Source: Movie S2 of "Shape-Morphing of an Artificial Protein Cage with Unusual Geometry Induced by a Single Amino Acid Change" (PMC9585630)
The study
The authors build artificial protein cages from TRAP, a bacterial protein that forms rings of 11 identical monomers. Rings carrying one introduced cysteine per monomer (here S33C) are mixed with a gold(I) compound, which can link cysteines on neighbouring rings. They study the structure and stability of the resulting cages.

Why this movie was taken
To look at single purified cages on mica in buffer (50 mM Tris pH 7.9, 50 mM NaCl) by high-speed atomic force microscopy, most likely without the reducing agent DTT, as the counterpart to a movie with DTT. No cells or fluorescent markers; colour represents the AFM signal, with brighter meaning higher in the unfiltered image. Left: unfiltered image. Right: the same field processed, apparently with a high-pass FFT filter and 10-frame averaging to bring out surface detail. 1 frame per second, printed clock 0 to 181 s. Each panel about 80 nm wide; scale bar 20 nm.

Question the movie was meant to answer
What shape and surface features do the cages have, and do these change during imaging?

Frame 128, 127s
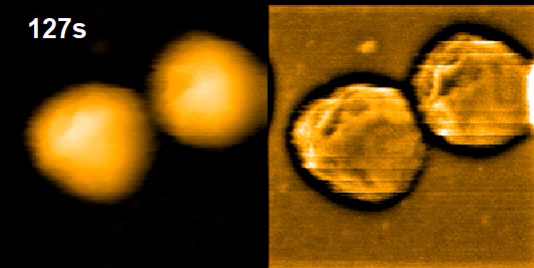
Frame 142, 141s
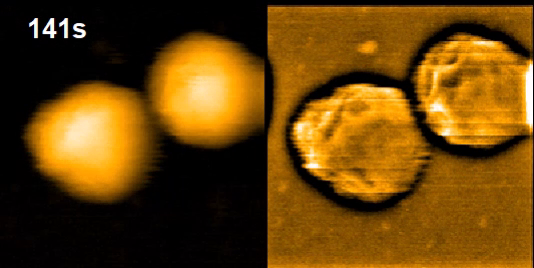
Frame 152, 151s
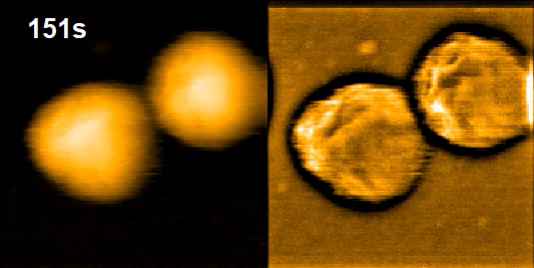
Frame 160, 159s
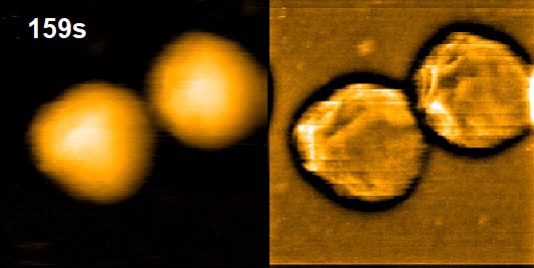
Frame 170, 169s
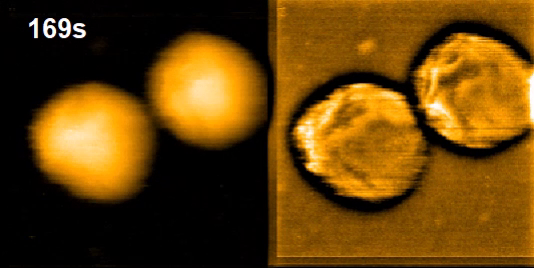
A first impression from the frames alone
A strip of shell sinks within about two scans, stays down and joins two separate pits. Seen: the groove and the rounded pit stay separate through about 144 s. From 146-147 s the ridge between them drops, and by 155 s they form one slanted hollow that lasts to 181 s. The right cage shows no matching drop, and no fragment is seen leaving. Established: rings in TRAP cages are joined through a few small Au(I)-thiolate contacts. Inference: this could be a discrete failure in which a ring or part of one hinges inward after one or more bridges break. Loss of protein into the cavity would look similar. Most other changes in the movie are gradual or reversible, so this is the best candidate for a single-bond-scale event.

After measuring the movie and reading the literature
Patch of protein cage abruptly sinks one nanometre
While one artificial protein cage was being scanned by atomic force microscopy, a patch about half the area of one building-block ring dropped by about one nanometre, mostly between two one-second scans, and stayed down; similar-sized jumps occurred at other times on it and on its neighbour, and their cause is untested.

A TRAP cage is a hollow ball of protein rings stapled by gold-sulphur bridges. Here, without reductant, a tip scans two cages once per second. The first reader saw a ridge between a groove and a pit on the left cage sink near 146-147 s and proposed that a ring hinged inward after bridges broke. That cause could not be tested: there is no retrace, force series or bond readout, and this is one event on one of two cages.

The sinking is real. The right panel is averaged over ten frames and cannot time it. In the unaveraged panel, converted with the published 0-20 nm scale, the patch falls about 1 nm over 23-29 nm2, mostly between 146 and 147 s, and stays low. The right cage's top does not follow, and most other relief on the left cage barely moves, which argues against a tip change or rolling.

It is less clean than described. With the surroundings subtracted, a ramp of 11-13 seconds fits better than a step. The ridge flattens into a terrace with the pit unchanged, and near 163-166 s the groove side rises as the pit side sinks. The detector finds 14 steps of at least 0.75 nm, nine on the left cage and five on the right, 11 of them downward; one on the right is as large.

How big a change is it? In a simple model of 20 rings imaged by a tip of matching size, a lost ring would leave a dent of 2.6-3.5 nm over 89-99 nm2; a ten-degree tilt would leave 1.4 nm over 46-48 nm2. The observed depth fits a small tilt, but its area is half that, so no modelled case fits fully. Whole-ring loss is unlikely; a small sag or partial tilt is my inference. It might need no broken bridge, although the paper shows some bridges missing.

The left cage's top falls from 17.5 to 16.6 nm during the movie, which suggests wear by tapping, but the right cage has steps without flattening, so wear is not shown either.

The source presents this movie as intact cages. Stepwise local damage under repeated scanning is known for adenovirus; an earlier high-speed AFM paper on TRAP cages could not be opened. In the DTT movie, one of four cages steps locally before breaking, but its outline changes too. The useful next test is many cages at two forces, with trace and retrace.

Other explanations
1. Hinge after one or a few Au bridges fail (first reader): about 12%. For: abrupt, persistent, depth of a small tilt; the source shows missing bridge densities and about 50 Au per cage. Against: no bond readout; modelled area too large; partial reversals at the same site; equal steps elsewhere.
2. Loss of a whole ring: about 2%. Depth and area disagree by about 2-fold and 3-fold or more; no total-volume step at 147 s, though that trace is noisy.
3. Loss or shift of a ring fragment or internal cargo: about 13%. Cargo is reported. No fragment noticed in the frames viewed, but one could be lost between scans or into the cavity. Not modelled.
4. Tip, feedback or local-compliance artefact: about 13%. For: fast-axis streaks, slow flank changes, steps on both cages at other times, relief concentrated on the upper-left of both cages. Against: right-cage top and other left-cage relief unchanged at 147 s, no lasting change of edge jaggedness. Needs retrace.
5. Rolling or sliding of the cage: about 4%; relief elsewhere shifts about 0.3 nm. Shifting the ROI pattern by 2 px raises its correlation only from 0.75 to 0.84.
6. Averaging or FFT artefact: under 1%; it is in the raw panel.

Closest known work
NEAREST OPENED: PMC3595926 (passages): adenovirus scanned repeatedly at about 100 pN loses pentons stepwise, voids grow and coalesce, in 13 particles. Same: abrupt, local, lasting loss of relief during sub-rupture AFM scanning. Different: virus, whole capsomers lost, controlled force, minutes per image. Left as new here: one timed (1 s), about 1 nm event smaller than a ring on a gold-linked artificial cage, cause unknown.
PMC13031453 (opened, a check, passages): review; recurrent imaging at hundreds of pN can drop single capsomers.
PMC9052746 (opened, checks, passages): gold-nanoparticle TRAP cages, HS-AFM with and without DTT, stiffness 0.16-0.27 N/m; no such step in the passages read.
PMC9585630 (source, opened): bridge occupancy and flexibility.
Not opened: Imamura et al. 2015 Nano Lett (10.1021/nl5045617), HS-AFM of TRAP-cage dynamics, seen only as a reference; it could already contain such events. PMC13648270 and PMC11925324 seen in search results only.

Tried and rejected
A first height map with the colour knee at 10 nm made a false contour ring; the published colour bar and gradient continuity put it near 14 nm and the work was redone. Right-panel timing rejected because of 10-frame averaging. Rolling, tip change and a shared scan glitch tested and not supported. Whole-ring loss tested by tip-dilation model and disfavoured. The first DTT scan was spoilt by disturbed frames around 20-30; rerun from 10 s with centroid tracking. My earlier claim that the context favours wear was narrowed, because the unflattened right cage has equal steps.

